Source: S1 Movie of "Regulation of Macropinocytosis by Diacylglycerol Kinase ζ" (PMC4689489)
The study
The authors compare wild type mouse embryonic fibroblasts with fibroblasts lacking the lipid kinase DGKζ, and ask whether this enzyme matters for macropinocytosis, the uptake of outside fluid in large vesicles (macropinosomes).

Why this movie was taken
It is the wild type recording, to be set against a similar movie of DGKζ-null cells. Immortalized wild type fibroblasts were serum-starved for 24 h, given platelet-derived growth factor (PDGF, 50 ng/ml in the caption; the methods say 25 ng/ml) and filmed immediately. Single panel, phase contrast, no fluorescent marker; the authors score macropinosomes as circular, phase-bright vesicles. One image every 10 s for about 30 min; the printed clock runs from 00:00:00 to 00:29:50. The caption gives the scale bar as 10 µm, but the methods mention both 10x and 40x objectives and the cells look small for that bar, so the scale is uncertain.

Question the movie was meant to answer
After PDGF is added, what changes, if any, are seen at the surface and inside wild type fibroblasts, when, where, and in how many cells?

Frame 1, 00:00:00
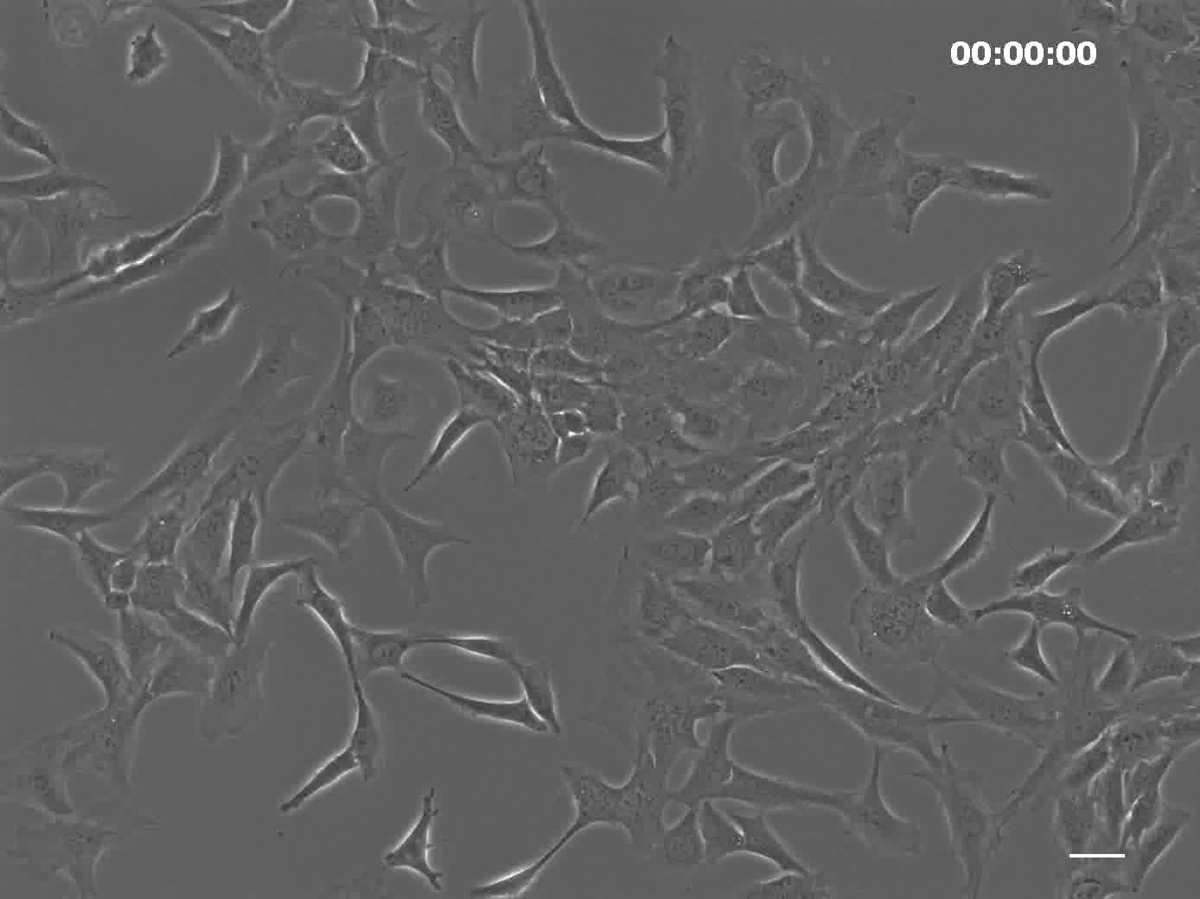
These mouse embryonic fibroblasts are adherent, migratory connective-tissue cells that carry PDGF receptors. After 24 h without serum, those receptors should be largely idle. In fibroblasts generally, PDGF makes the receptors dimerise and autophosphorylate, activating PI3-kinase, PLCγ and Ras. Rac then drives branched actin assembly, raising sheet-like ruffles at the cell edge and circular ruffles on the dorsal surface. Some ruffles fold over and seal, trapping medium in macropinosomes that move inward, shrink and fuse with endolysosomes. DGKζ converts diacylglycerol to phosphatidic acid, so it could tune this Rac-dependent step; these wild type cells, which have the enzyme, set the reference response.

At time zero the fibroblasts look quiescent. Many are spindle-shaped or stellate with long, tapering processes and smooth concave edges, as expected of cells under tension between a few adhesions; others are spread thin and overlap in a crowded central sheet beside cell-free gaps. The bright rims follow thick or steep cell borders, a phase halo rather than evidence of ruffling. I see no clear circular ruffles, and the cytoplasm holds mostly fine granules, probably ordinary organelles, with only scattered bright specks too small to call macropinosomes. This serves as the baseline, although PDGF may already be present and a single frame cannot show motion.

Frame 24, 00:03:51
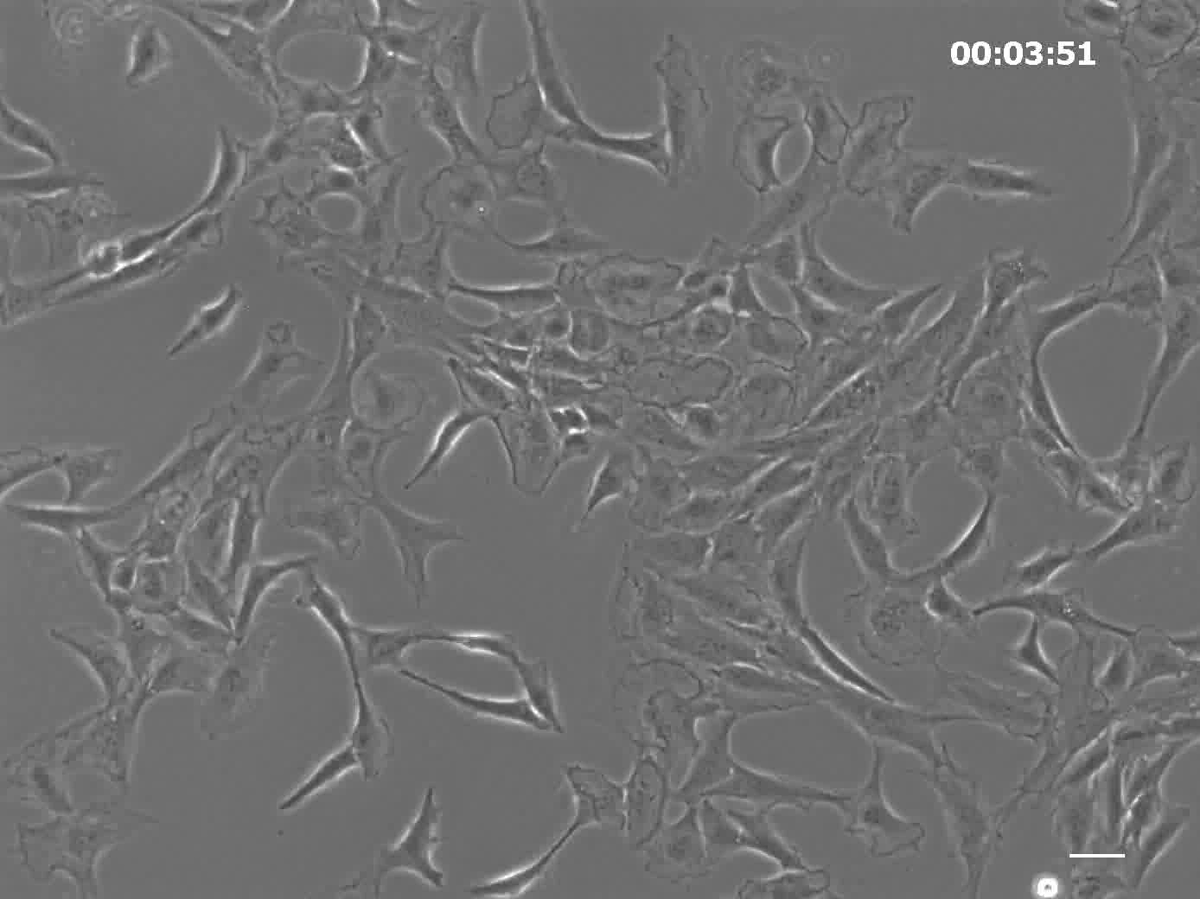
The fibroblasts have begun to respond, and they do so mainly at their margins. Between about 1 and 2 min, thin edges that had been faint become sharp, dark and scalloped, first in parts of the central sheet and then in spread cells across much of the field. By 3:51 many broad cells carry these wavy borders, while most narrow spindle cells keep their shape. Margins move outward little, so the edge is probably thickening and lifting into ruffles more than advancing. This timing fits PDGF receptors activating PI3-kinase and Rac, with Arp2/3-driven actin pushing up the membrane, though none of these is visible here. A focus shift could sharpen edges, but would not readily explain the new scalloping.

A few closed, wavy outlines within the sheet could be early circular dorsal ruffles, or the ruffling margins of cells lying over neighbours. I see no convincing wave of phase-bright macropinosomes yet, so ruffling precedes any clear fluid uptake.

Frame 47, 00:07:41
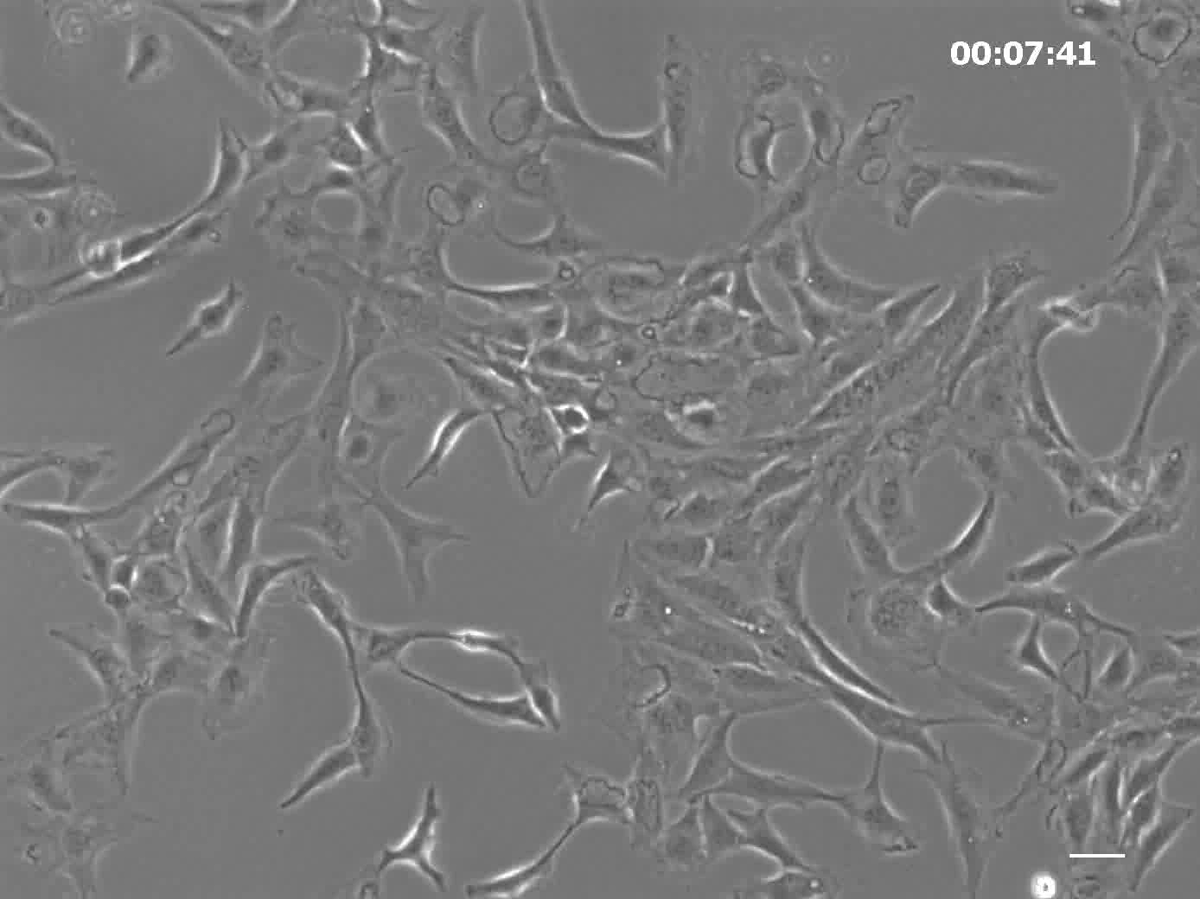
The fibroblasts are moving from marginal ruffling to closed, circular ruffles, and the first phase-bright vesicles are appearing. In several spread cells at the top of the field, wavy outlines have drawn into smaller, smoother, darker rings by 7:41; one broad cell holds two. At the left edge of the lower sheet, a long loop also shortens and collapses to a small dark ring. This supports the earlier suggestion that some closed outlines were early circular dorsal ruffles, although the large outline in the central sheet has barely changed and stays ambiguous. Lower in the sheet, an extensive scalloped border has given way to a short, thick, curved fold. Actin at the ring is probably being assembled and turned over as the ruffle closes inward, concentrating membrane into a steep wall.

Small, round phase-bright spots arise from about 6:20, first beside a nucleus in the upper sheet and by 6:50 in a broad cell at the lower sheet; both persist and brighten. They could be the first macropinosomes, but no ring is seen closing over either. Most spindle cells keep their shape, so the response remains uneven.

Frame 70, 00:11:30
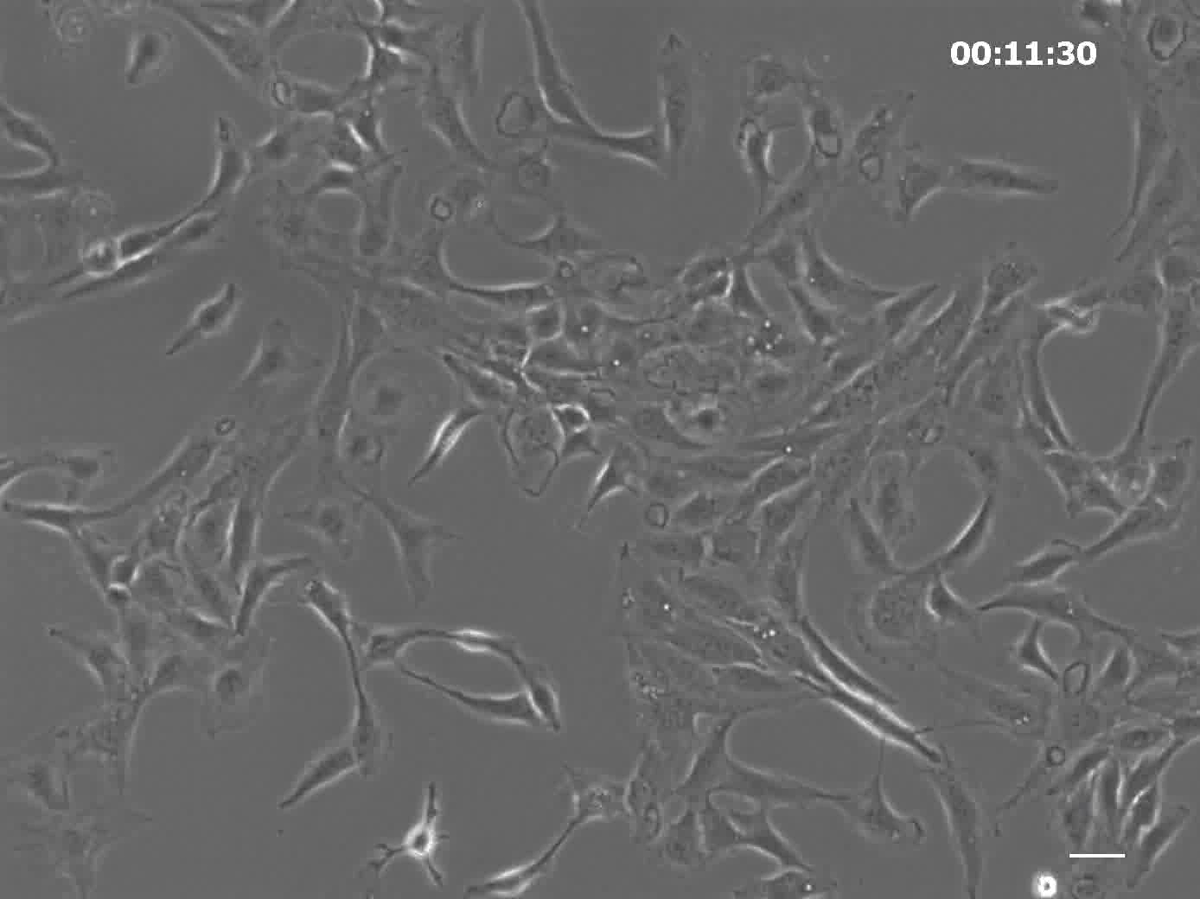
The fibroblasts' circular ruffles are now constricting, and in one cell a ruffle gives way to vesicles where it closes. In the upper right of the central sheet, a wavy margin rounds into a ring by about 8:30 and keeps narrowing. Phase-bright vesicles appear along its edge from 9:20, and by 11:30 the ring is gone and a cluster of small vesicles occupies its place. That order and position fit macropinosomes sealed from the ruffle wall, although the sealing step is not resolved. In macrophages, one ruffled area can also produce several macropinosomes (PMC8355319).

Elsewhere closure is widespread but not synchronous. Near the lower right, one cell draws an elongated outline into a small, thick-walled ring over about three minutes, while its neighbour rounds a pointed outline into an oval that shrinks far less. One of two rings in an upper-right cell collapses by 11:10, and others tighten at the upper left of the sheet and at a long process tip on the left. The curved fold closes into a ring by about 10:00, then becomes a patch of pale, vesicle-like bodies. Actin assembly at the ring, coupled to membrane curvature and perhaps contraction, probably drives closure. One stellate cell at the bottom also retracts and rounds, perhaps through contraction unrelated to uptake.

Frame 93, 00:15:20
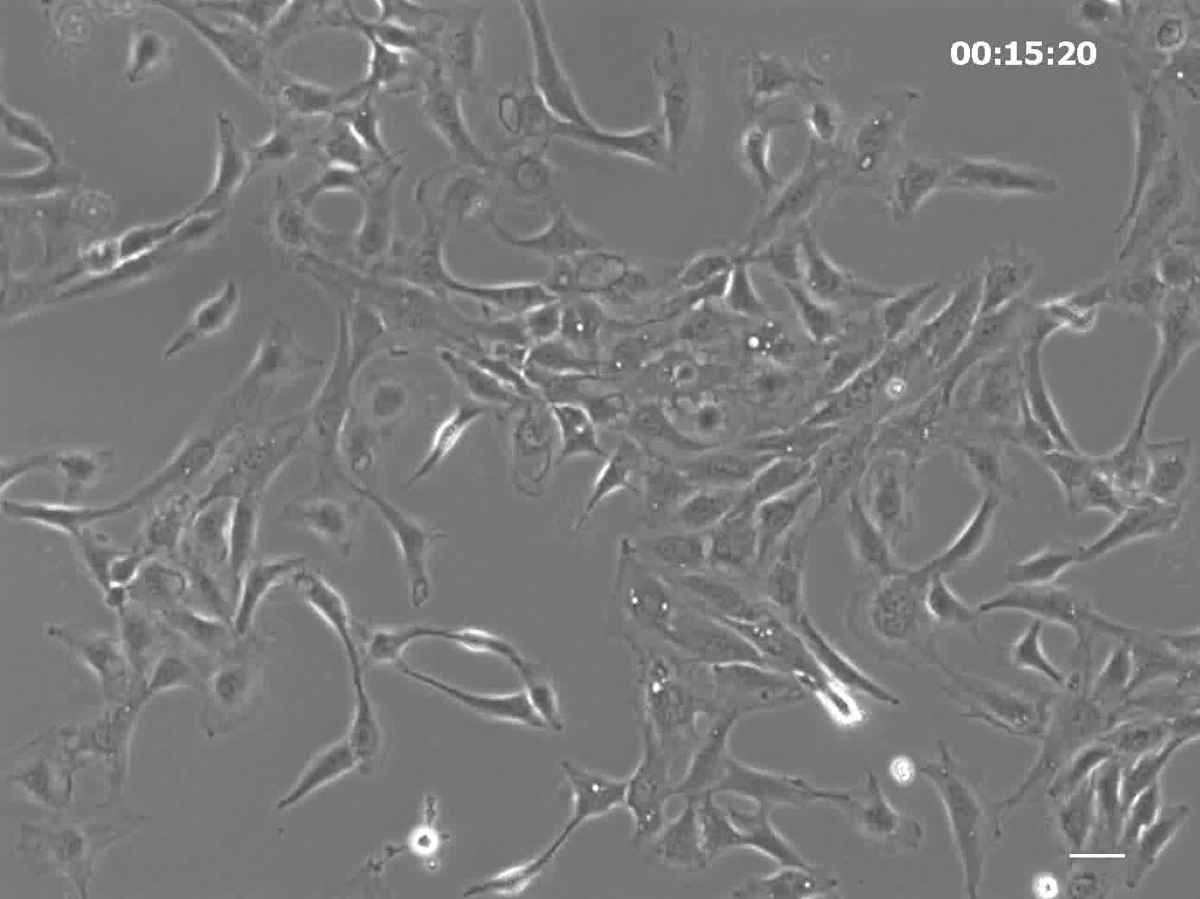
The fibroblasts are finishing many circular ruffles, and vesicles now brighten at the sites where rings closed, so the response is shifting from surface to interior. In the central-sheet cluster, one vesicle grows about fivefold in signal. In an upper-right cell, two rings close in turn and each leaves a bright vesicle, by about 12:30 and 14:50. In a broad cell below the sheet, the pale patch left by the curved fold draws together into one large vesicle by about 13:30, probably by fusion or swelling. A ring at the sheet's lower edge shrinks to a dark streak by 14:10, and a small bright dot follows there at about 15:10. The large central outline is now a small ring, favouring a circular ruffle.

Other rings, at the left process tip and in a spread cell at the upper left, vanish without a visible vesicle and may have collapsed unsealed; in macrophages, blocking PI3-kinase lets ruffles round up and then fall back into the surface (PMC8355319). Closure remains asynchronous: an oval near the top is still narrowing.

Separately, one long spindle cell snaps its tail back within 10 s, just after 15:00, probably as adhesions fail under actomyosin tension. The stellate cell has rounded further, leaving thin processes. Two bright round bodies drifting over the culture are probably loose cells or debris.

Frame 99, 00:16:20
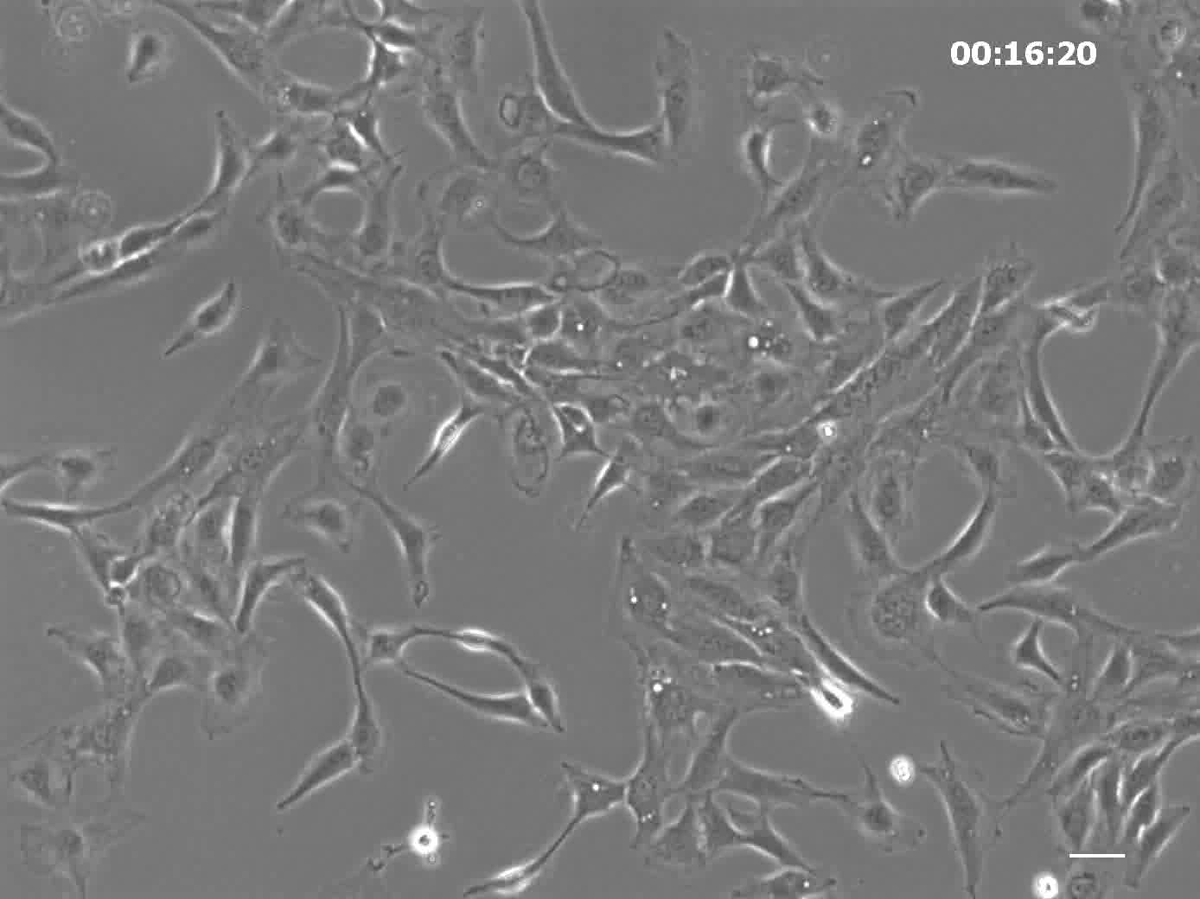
The fibroblasts are now mainly holding the vesicles they have already made while the last circular ruffles finish closing. The small ring in the central sheet, the remnant of the large outline, closes down and compact bright bodies take its place, their signal about doubling within the minute. Their position and growing brightness favour new macropinosomes over crumpled membrane, though sealing is not resolved. The oval near the top keeps narrowing without closing, and in the crowded group at the left a curved fold appears to round into a small ring. I see no new wave of ruffling, so the PDGF response is probably waning at the surface.

In the broad cells below the sheet, the small vesicle cluster keeps its positions and brightness, and in the neighbouring cell a second vesicle brightens beside the large one. That persistence fits sealed, fluid-filled macropinosomes better than fleeting membrane folds. The retracted spindle cell's tail shortens only slightly further, a slow contraction following its fast recoil.

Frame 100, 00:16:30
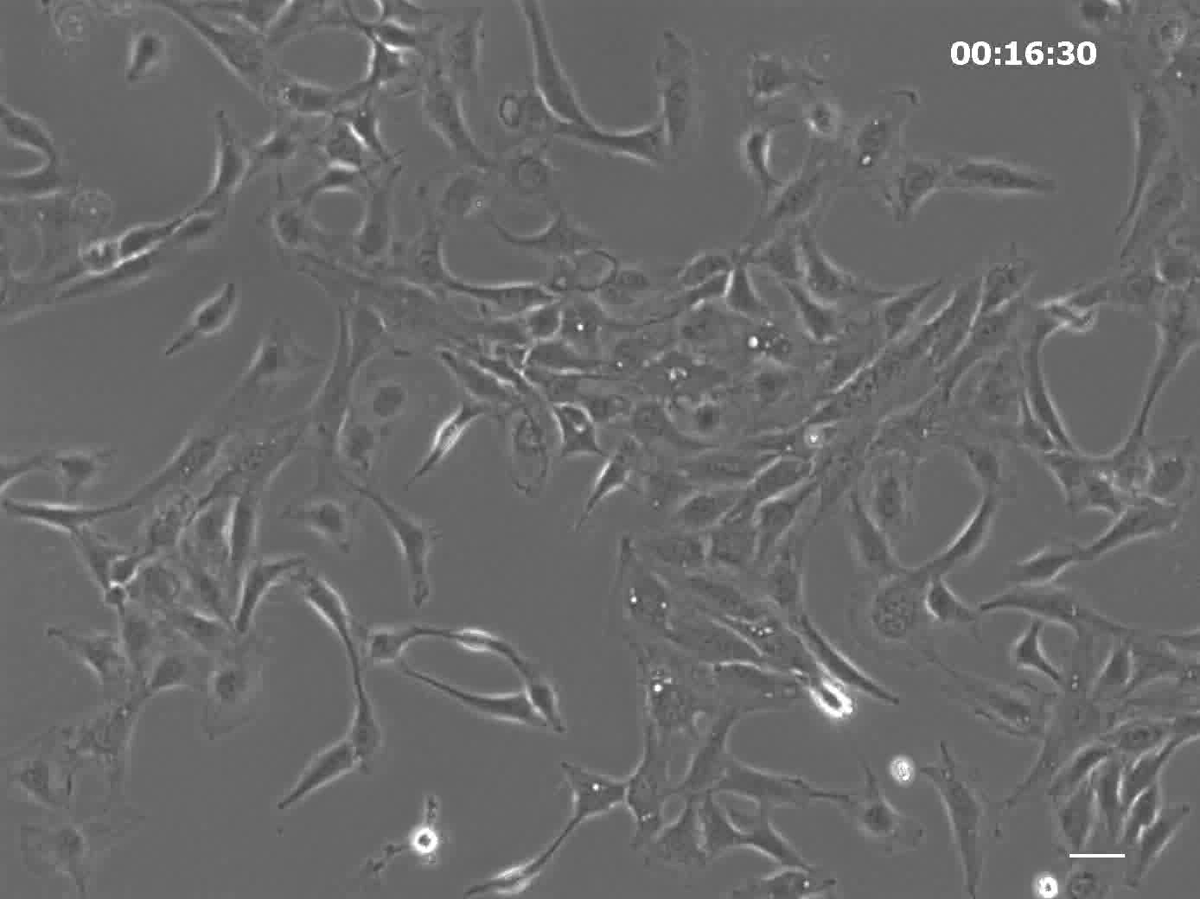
The fibroblasts did not visibly change over these 10 s. The phase-bright vesicles in the central sheet and in the broad cells below it keep their positions, sizes and grouping, with no clear fusion, shrinkage or new vesicle. The oval near the top and the wavy outline at the sheet's left margin also persist. Ring closure here has taken minutes, so 10 s of stillness fits slow actin turnover and membrane remodelling, and does not show that ruffling has stopped.

The one obvious movement is probably not a cell response. A bright round body over the right side of the central sheet shifts by about its own width and dims, while the cells beneath stay put. Vesicles nearby hold still, so this is most likely a loose cell or debris drifting out of focus above the layer, and it should not be scored as a macropinosome.

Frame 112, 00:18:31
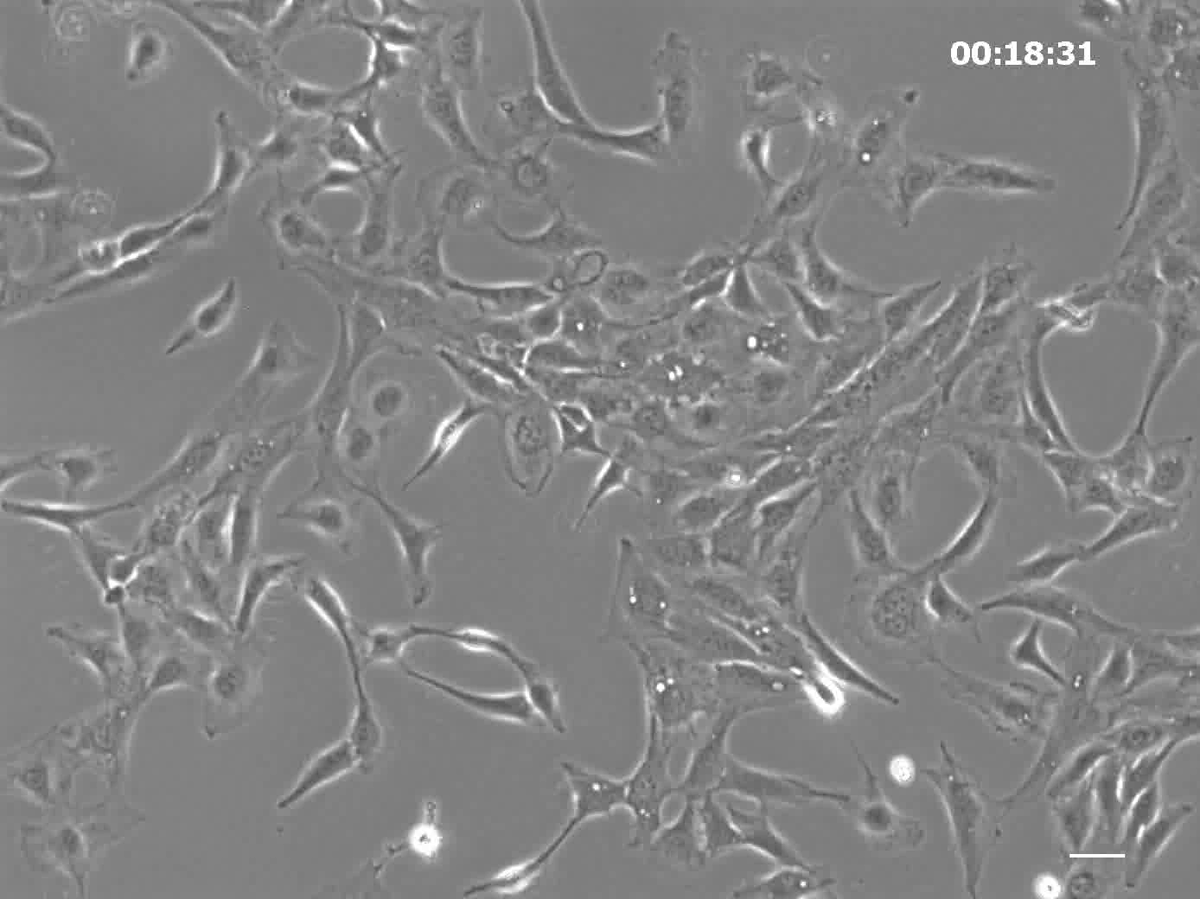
The fibroblasts are still closing late circular ruffles while newly made vesicles round up. At the upper edge of the central sheet, a loop contracts into a smooth, dark-walled ring over these two minutes. The oval near the top tightens to a tiny ring by 18:31, with no large vesicle in its place so far. In a cell at the upper right, a curled fold at the tip condenses to a compact dark knob, perhaps a collapsing ruffle. Surface activity is therefore sparse but continuing, so "waning" remains fair, though actin-driven closure has not ended.

Inside the central sheet, the bright bodies left by the closed central ring separate into two round vesicles lying side by side and become clearly brighter, as newly sealed macropinosomes would. The large vesicle in the neighbouring cluster does not grow over the same time, so the brighter illumination in the last frame is not the cause. In the broad cell below, the paired vesicles keep their arrangement without merging, and the elongated vesicle in the upper-right cell rounds up. Rounding would fit membrane tension drawing a freshly closed compartment into a sphere.

